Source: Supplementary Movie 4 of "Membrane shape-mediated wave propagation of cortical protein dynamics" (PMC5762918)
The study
The authors combine modelling and live imaging to study how proteins behave over time at the cell cortex, and whether the mechanics of the plasma membrane matter for this. The cells are RBL-2H3 (rat tumour mast cells), sensitised overnight with anti-DNP IgE and stimulated with multivalent antigen (DNP-BSA).

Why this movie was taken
It is an osmotic shock experiment, meant to alter membrane tension. The cell expresses FBP17-GFP, an F-BAR domain protein that binds membrane and active Cdc42. Imaging is by TIRF microscopy, so the signal comes from the ventral (substrate-facing) cortex. Single panel, inverted lookup table: darker means more FBP17-GFP. The cell was perfused with normal buffer (300 mOsm) for 100 s, then hypo-osmotic buffer (0.1X, 30 mOsm) for 25 s, and this cycle was given twice; solution exchange takes under 1 s. The printed clock runs from 0 to 349 s over 350 frames, about 1 s per frame. Scale bar 20 µm. The exact switch times are not marked in the two frames checked.

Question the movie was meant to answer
Does a change to hypo-osmotic buffer, and the return to normal buffer, affect the pattern and dynamics of cortical FBP17, and if so how?

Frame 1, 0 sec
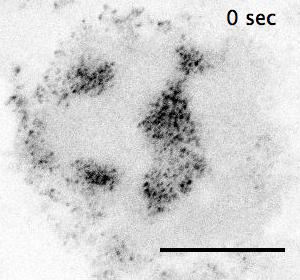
The ventral cortex of this mast cell is an excitable sheet, in which membrane, signalling proteins and actin switch each other on and off. Antigen crosslinks the IgE held by FcεRI and activates the cell. In other work on these cells, active Cdc42, FBP17 and actin then assemble and disassemble in travelling waves or oscillations. FBP17 binds phosphoinositide-rich membrane and active Cdc42, favours shallow curvature, and promotes actin nucleation through N-WASP; delayed inhibition probably ends each pulse. Hypo-osmotic buffer will drive water in, swelling the cell and probably raising membrane tension. A taut membrane is harder to bend, so FBP17 might detach, but swelling also dilutes the cytosol and could alter adhesion to the glass, which TIRF would register too.

At 0 s, in what should be normal buffer, the cortex is already patterned. FBP17 is concentrated in a broad band about 20 µm long across the middle of the cell and in several smaller patches, with sparser puncta toward one margin. Each patch consists of many submicron puncta, so FBP17 recruitment is local and clustered, while the cortex between patches holds only a weak, diffuse pool. These patches are probably wave segments caught in passing, but one frame cannot show whether they travel, pulse or stand still.

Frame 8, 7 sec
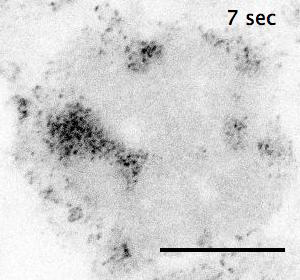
The cortex is cycling FBP17 on and off within seconds, which supports the reading of the patches as travelling wave segments. FBP17 leaves the central band first from its edges: the band narrows by 2 s and is a small cluster by 4 s. Meanwhile a small focus near one margin, seen at 4 s, ignites cortex that had been nearly empty. By 7 s it spans about 8 µm and has joined the remnant of the old band. FBP17 arrives there partly as a haze at 5 s that resolves into puncta by 7 s, so membrane recruitment may precede clustering.

Another patch shifts about 9 µm along the cell periphery in 7 s, roughly 1.3 µm/s. That is probably successive recruitment of fresh FBP17 ahead and release behind, driven by active Cdc42 and phosphoinositides, rather than transport of the same molecules. Simultaneous loss and gain in different regions argues against a change in focus or adhesion. In normal buffer, this is the baseline for the shock.

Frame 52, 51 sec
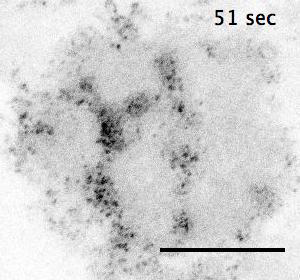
The cortex is running as a relaxation oscillator: FBP17 returns to the same central membrane about every 15 s. The region left of the cell centre is loaded at 7, 22, 36 and 51 s and nearly empty at 14, 29 and 44 s. When it is empty, FBP17 sits on cortex nearer the margins, and an L-shaped patch recurs at almost the same place at 29 and 44 s. The two zones are roughly in antiphase, so activity probably sweeps between them.

Each cycle's shape differs (compact patch, arc, thin line, branched band), so no fixed scaffold dictates the pattern. More likely, each region recovers from a refractory state, then is re-excited by whichever front arrives. In other work on these cells, SHIP1 and phosphoinositide turnover set this pace.

The buffer should still be normal. A 25 s shock would span one to two cycles, so FBP17 loss must outlast a normal quiet phase and affect both zones to implicate it.

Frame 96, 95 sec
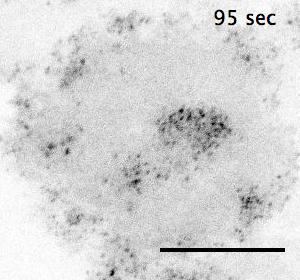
The cortex keeps its rhythm, with many regions reloading FBP17 about every 14 s, but those regions now fall more into step. The region left of centre loads at 62, 76 and 88 s, so its pace holds while its strength varies: the 88 s pulse covers only about half as much of that region as the one at 76 s. Some cortex probably fires before Cdc42, phosphoinositides and actin have fully reset, giving a weaker pulse.

Across the cell, dense bands at 76 s turn pale and diffuse by 80 s, and at 84–86 s FBP17 has left almost the whole cortex. By 90 s clusters are back over much of it. This near-silence arises in normal buffer, so a brief cell-wide gap is not by itself a shock response. It lasts about 3 s, and the diffuse pool and footprint do not pale, which gives a benchmark. Waves that happen to align, leaving much of the cortex refractory together, could explain it.

FBP17 now fills a patch about 12 µm wide right of centre, on cortex that was clear at 88 s and framed by an arch of FBP17 at 90–92 s. That fits a front closing in on recovered membrane.

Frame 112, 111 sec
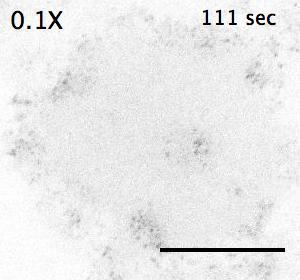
The hypo-osmotic shock has begun, and within about 7 s FBP17 is lost from almost the whole ventral cortex. The cell entered it mid-wave: from 100 s a strong front swept from the upper cortex down the right side at roughly 2–3 µm/s, faster than the earlier patch, while a lower patch moved to meet it. The 0.1X label appears at 104 s. The upper and left cortex empties from 105 s, yet the front still advances until 108 s, when its puncta look hazier. By 111 s only pale clusters remain, in both the central and marginal zones.

This meets one criterion for a shock response, loss in both zones, but not yet duration. Two fronts meeting could also extinguish each other, although loss far from the collision is harder to explain that way. What a normal trough does not explain is the paler diffuse pool: it has fallen by more than half since 104 s, whereas it stayed steady through the near-silence at 84–86 s. That suggests diluted cytosol or membrane slightly farther from the glass. The footprint persists, so gross detachment is unlikely. Rising membrane tension probably hinders FBP17 binding, but dilution could weaken recruitment too.

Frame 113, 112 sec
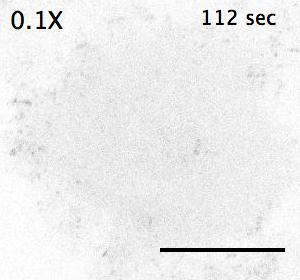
The swelling cell is now shedding its last organised FBP17, and clusters in widely separated regions dissolve within the same second. The lower cluster, about 5 µm long at 111 s, is reduced to a faint trace. The one right of centre is down to a few puncta, and the upper-left and right-hand clusters fade too. No new focus ignites, whereas in normal buffer loss in one place came with gain in another. Colliding fronts could not easily clear such distant patches together, so a cell-wide cause is more likely.

The diffuse pool and footprint look much as they did a second earlier, so lifting from the glass or dilution alone does not readily explain this step. FBP17 probably unbinds quickly once tension, or failing Cdc42 and phosphoinositide signals, stops renewing it. Sparse puncta persist at the left margin, perhaps more stable sites outside the wave machinery. Whether the quiet outlasts a normal trough is still untested.

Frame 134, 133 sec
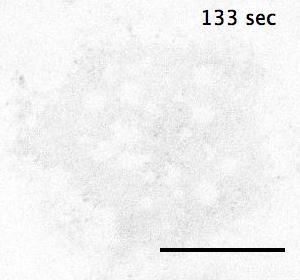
Hypo-osmotic swelling has silenced the whole FBP17 cortex, and the shrinking cell is only starting to recover. The last interior clusters are gone by 116 s, and almost nothing is clustered at 122–126 s. The interior stays quiet for nearly 20 s, whereas before the shock no region was empty for more than about 14 s, so the shock is implicated. The left-margin puncta also vanish, only later, so I was wrong to suggest they were stable sites; they probably just release more slowly.

The 0.1X label ends after 129 s, and small round pale areas are already opening in the diffuse pool at that time, so normal buffer has probably just reached the cell. By 133 s many are distinct, up to about 4 µm wide. In other cells, water expelled on such a return is trapped against impermeable glass and pushes the ventral membrane inward as vacuole-like dilations (PMC4490354). These would push FBP17-containing cytosol out of the TIRF layer, though internal vacuoles could look similar. The pool between them is densening again, fitting a reconcentrating cytosol or closer apposition. A left-margin spot and faint puncta suggest binding is resuming, but no wave has formed.

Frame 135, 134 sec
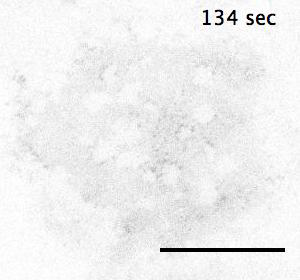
As the cell readjusts to normal buffer, FBP17 is starting to cluster again on the ventral membrane, some 4–8 s after the return. Puncta that were barely above the diffuse pool at 133 s are now distinct across about 10 µm of cortex just right of the centre, with others beside a pale area near the lower right and along the left margin. Their appearance in several separate places suggests that a cell-wide block is lifting, probably as tension falls and the cytosol reconcentrates, rather than one front spreading. The step is small, and image compression may exaggerate its sharpness.

The pale areas keep their places, and some new puncta lie along their edges, including a short arc about 6 µm long. FBP17 may favour the curved membrane there, or these edges may simply be the nearest membrane still close to the glass. The clusters remain weak, and no travelling wave has formed.

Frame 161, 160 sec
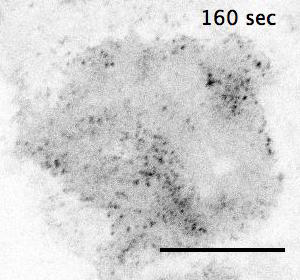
Return to normal buffer has restarted FBP17 excitability, first as a nearly cell-wide pulse and then as travelling waves. By 138 s, about 9 s after the return, small puncta cover most of the ventral cortex, and by 143 s most have gone. The shock probably left distant regions in a similar recovered state, so they fired together when the block lifted and then became refractory. This loss occurs in normal buffer, so it is not a second shock response.

A loose ring of puncta right of centre at 147 s then expands, nearing the right and lower margins by 151 s and lining them at 156 s, at roughly 1–2 µm/s. Behind it, a new band forms near the centre; by 160 s a dense diagonal band and an upper-right patch are present, so waves have resumed within about 30 s.

The cell also changes its contact with the glass: its right edge draws in by about 2 µm between 133 and 143 s, then spreads out again by 160 s. Shrinkage as water leaves, then respreading, would explain this. Most pale areas close as the diffuse pool densifies, fitting membrane resettling and reconcentrating cytosol. Reversal argues against lasting damage but does not separate tension from dilution.

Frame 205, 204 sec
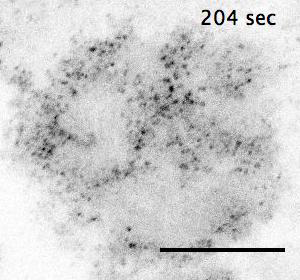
The ventral cortex has regained its wave activity in normal buffer, with a rhythm matching the pre-shock one. Cortex just below the centre loads FBP17 at 161, 171, 183 and 196 s and is nearly empty between, at 165, 177, 189 and 203 s. The gaps of 10–13 s are close to the roughly 14 s typical across the cell before the shock, suggesting that Cdc42, phosphoinositide and actin turnover have largely recovered.

At 182 s, FBP17 forms a compact disc about 8 µm wide there; by 189 s the disc has emptied and bands lie around the cleared cortex. The same site fires at 196–197 s and is again partly ringed at 204 s. This fits fronts spreading outward and leaving refractory membrane behind, although separate fronts could contribute.

Most pale areas have closed, but faint ones come and go at 197–200 s, and the diffuse pool left of centre is thin at 204 s. Membrane resettling is therefore far advanced rather than complete, and waves do not need it to finish. The shock seems to pause the oscillator reversibly. By protocol, the second shock should come near 226–230 s and will test whether silencing repeats.

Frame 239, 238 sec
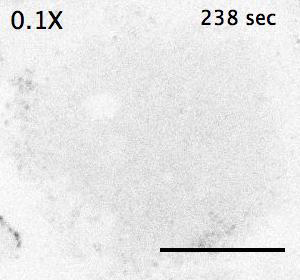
The second hypo-osmotic shock has again silenced FBP17 across the cortex, so the response repeats in the same cell. Waves were vigorous until 229 s, with dense puncta in the lower left, the centre and the margins. From 230 s all these regions and the diffuse pool weaken together, and by 238 s the interior holds no clusters. Faint clusters remain only at the left and lower-right margins, again suggesting slower release at the edges. The 0.1X label appears at 234 s, 4 s after the fading starts. Because the fall takes about 8 s and pales the diffuse pool as in the first shock, the buffer probably reached the cell near 229–230 s and the label is late. A natural trough would not thin the diffuse pool. That paling again fits dilution or a wider gap to the glass, alongside tension.

Earlier, in normal buffer, a pale area opens left of centre by about 212 s and grows, ringed by FBP17 at 214–217 s in a band about 8 µm across. The membrane there probably lifts or is indented by a vacuole, and its rim may favour FBP17, though a passing wave could also form the ring.

At 235 s a sharp, strongly labelled line also appears abruptly beyond the lower-left gap. It could be a neighbour's edge touching down or a fragment carried by the flow.

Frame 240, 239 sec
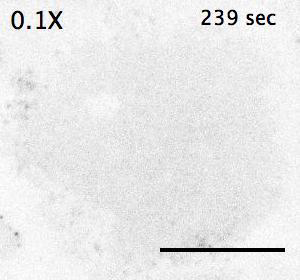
The main cell stays silent under the shock: its interior ignites no new focus, and its weak left and lower-right marginal clusters persist, so release there is still slower. The silence has not yet outlasted a normal trough.

The strongest change is outside the main footprint. The line at the lower left, about 6 µm long and still nearly continuous at 238 s, breaks up within a second into two or three isolated puncta. It is not a remnant of the earlier waves, because it appeared only at 235 s, about 5 s into the shock, on glass that had held no line. Since then it has faded in place without moving, so it is not a travelling front either.

It may be the edge of a neighbouring cell pressed onto the glass by swelling, which then loses FBP17 as its own block takes hold. A fluorescent fragment brought in by the buffer flow and then bleaching or drifting out of focus would look similar. The line therefore cannot show that the shock acts beyond this cell, and it says little about FBP17 release here.

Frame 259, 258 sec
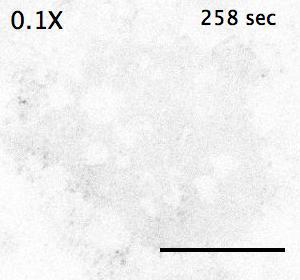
The second shock has held the FBP17 cortex silent beyond a normal trough, and recovery is just beginning. The line at the lower left is gone by 241 s and the last marginal clusters by about 248 s. Only isolated faint puncta appear inside the cell between 238 and 252 s, and no focus ignites. The silence therefore meets the duration test, well beyond the 14 s maximum for any region before the shocks, and repeats the first shock. The diffuse pool also pales until about 253 s, fitting continued dilution or a wider gap to the glass.

The old pale area left of centre closes by 245 s as the cell swells, then reopens in the same place at 254–255 s, with others about 3–4 µm wide. That favours a membrane recess flattened by swelling and refilled when water leaves, as such dilations do in other cells when shock is reapplied (PMC4490354), though a vacuole remains possible. FBP17 clusters return along the left and lower margins, then the lower centre and upper right, without a wave.

The 0.1X label persists, but the pale areas reopen about 25 s after fading began at 230 s, the same delay as in the first shock. Normal buffer has therefore probably been back since about 254 s. Recovery within hypo-osmotic buffer is less likely, but not excluded.

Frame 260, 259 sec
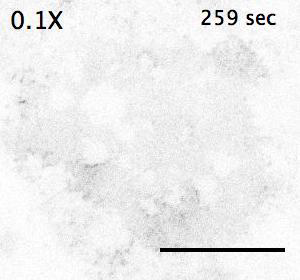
FBP17 is returning to the ventral membrane in several separated regions at once, an early sign that the second cell-wide block is lifting. Within a second, the lower centre gains haze and small puncta across about 12 µm. A patch about 8 µm wide strengthens near the upper-right margin, and the weak cluster at the left margin persists. This resembles the scattered restart after the first shock, although the sites differ, so recovery probably begins wherever Cdc42 and phosphoinositides reset first. Image compression may exaggerate the sharpness of this step.

FBP17 also strengthens a faint line into an arc about 3–4 µm long along the lower edge of a pale area left of centre. Only that side is lined, and it borders cortex that is loading too, so curvature may favour binding there but local activation could suffice. The pale areas remain open, which again fits water leaving the cell. The label still reads 0.1X, so normal buffer is inferred, and no travelling front has formed.

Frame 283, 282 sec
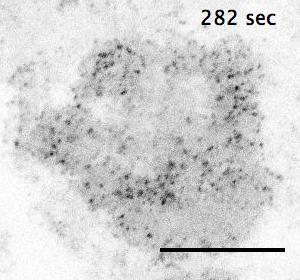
Return to normal buffer has restarted FBP17 excitability again, this time from the cell edge inward. By 263 s, with the 0.1X label gone, dense puncta line the left, lower and upper-right cortex while the centre stays nearly empty. The separate patches at 259 s now look like early parts of this peripheral band. FBP17 then clears from the edge and appears progressively inward, reaching the centre by 274 s at roughly 1 µm/s. A wave collapsing into still-excitable cortex fits, though a graded delay in recovery could mimic it. Edges may recover first because their membrane relaxes or resettles sooner.

As the centre empties, FBP17 returns near the margins at 278 s and fills a broken ring by 282 s, about 19 s after the first band, so cycling has resumed.

The cell also loosens its contact with the glass: the pale area left of centre widens to about 8 µm by 262–264 s and merges with the gap at the upper-left edge, leaving a notch, while the right edge draws in by about 3 µm before spreading again from 274 s. FBP17 lines part of the pale area's rim at 266–268 s, again allowing a role for curvature. Other pale areas shrink as the diffuse pool densifies, fitting resettling and reconcentration. The shock is thus reversible twice, but tension and dilution remain unseparated.

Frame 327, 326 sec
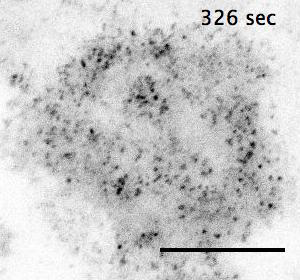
The ventral cortex is again cycling FBP17 between its margins and centre, so the oscillator has survived a second shock. FBP17 leaves the broken ring of 282 s, passes through an upper-right patch at 285 s and appears in a central band and a lower patch by 289 s. Much of the cortex loads together at 292–293 s, the centre fires densely at 302–311 s, and by 315–319 s it is nearly empty while FBP17 fills another broken ring. At 326 s the right and upper-left margins are still loaded as a new focus about 6 µm wide ignites above the cleared centre.

The pace is less regular than before. Many places reload after about 15 s, near the pre-shock value, but others do so after about 10 s or more than 20 s. Cdc42, phosphoinositide and actin turnover have probably recovered, while the coordination between regions is still loose. Outward fronts could link centre to ring, but separate local pulses remain possible.

The cell also closes a notch in its upper-left edge between 289 and 297 s, probably by respreading or membrane resettling on the glass, and FBP17 then clusters there. Faint pale areas remain, yet waves run around them, so complete resettling is not required.

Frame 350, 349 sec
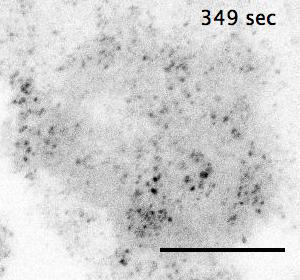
The recovered cortex remains excitable to the end of the movie, though its pulses vary in strength. As FBP17 leaves the margins, the focus above the centre shifts about 8 µm to a site just right of the centre by 334 s (roughly 1 µm/s). It then stops advancing, becomes a very dense 6 µm cluster by 338 s and disperses by 345 s. Fronts converging on well-recovered membrane could explain this, as could a local pulse with delayed inhibition.

The margins reload by 341 s, 15 s after 326 s, and FBP17 returns to the earlier focus site by 345 s. By 349 s only weaker patches remain, probably an ordinary quiet phase.

The trough at 334–335 s is unlike the shocks: outside the focus, scattered puncta remain, the diffuse pool stays dense, and reloading starts within about 2 s. In both shocks all clusters disappeared, the diffuse pool paled, and cortex stayed silent for 24–36 s. Hypo-osmotic shock thus reversibly suspends the oscillator, twice in this cell. Higher membrane tension is a plausible cause, but dilution and altered substrate contact are not excluded.

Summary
The ventral cortex of this antigen-stimulated mast cell behaves as an excitable sheet. FBP17 is recruited in clusters, probably by active Cdc42 and phosphoinositides, then released, and the cleared membrane seems to need time before firing again. In normal buffer (0–100 s), FBP17 appears in shifting patches and fronts moving at about 1–3 µm/s, and regions reload about every 14 s. Waves sometimes align, as in the nearly cell-wide trough at 84–86 s and the pulse at 90 s. In the first hypo-osmotic shock (label 104–129 s), FBP17 and the diffuse pool fade from 105 s, although a front already under way advances until 108 s. The cortex is almost free of clusters from 113 to 131 s. Puncta reappear by 134 s, a nearly cell-wide pulse follows at 138 s, and waves resume by 160 s. The second shock silences the cortex again from 230–238 s until about 254 s (label 234–259 s, probably 4–5 s late). FBP17 then reloads the margins by 263 s, reaches the centre by 274 s, and keeps cycling, less regularly, until the end.

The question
Yes: hypo-osmotic buffer reversibly stops FBP17 clustering and waves, and normal buffer restores them. The movie answers this clearly for this cell. Each part of the cortex stays silent for 24–36 s in a shock, against at most 14 s before, and the response repeats. The second fading begins before its label, but both shocks show about 25 s between the start of fading and the reopening of pale areas, as the protocol predicts. The mechanism is only partly addressed. Higher membrane tension could prevent FBP17 binding, but diluted cytosol or altered substrate contact remains possible, and tension was not measured. In the companion hyper-osmotic movie (Supplementary Movie 5), FBP17 waves also stop reversibly in another cell while the diffuse pool densifies. Arrest therefore does not require dilution or a dimmer TIRF layer, nor is it specific to swelling; the waves may need an intermediate mechanical state, or the two shocks may act by different routes.

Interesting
1. Pale areas open on return to normal buffer (129–133 s, 254–258 s), one at the same site more than once, with FBP17 along some edges. They may be membrane recesses filled by expelled water, as described in other cells (PMC4490354), whose curved rims recruit FBP17. Pale areas also open as the cell shrinks in the hyper-osmotic movie, which fits. Moderately sure of recesses, less of curvature sensing. Test: a membrane dye with extracellular fluid dye, and F-BAR mutants.

2. The cortex restarts differently: a nearly cell-wide pulse at 138 s, but an edge-to-centre sequence at 263–274 s. Both times the right edge draws in by 2–3 µm and then respreads. Shock may reset regions to a common state, with local membrane or signalling recovery setting the order. The sequences are clear, the cause speculative. Test: many cells, with Cdc42 and phosphoinositide sensors and tension mapping.

3. After the shocks, the diffuse FBP17 pool looks about a quarter denser and neighbouring puncta lie slightly farther apart (about 1.1 versus 0.95 µm), without growing in size. The cell may shrink below its starting volume after losing solutes, or sit closer to the glass. Low confidence. Test: volume measurement with a soluble fluorescent protein, membrane-marker TIRF, and unshocked controls.

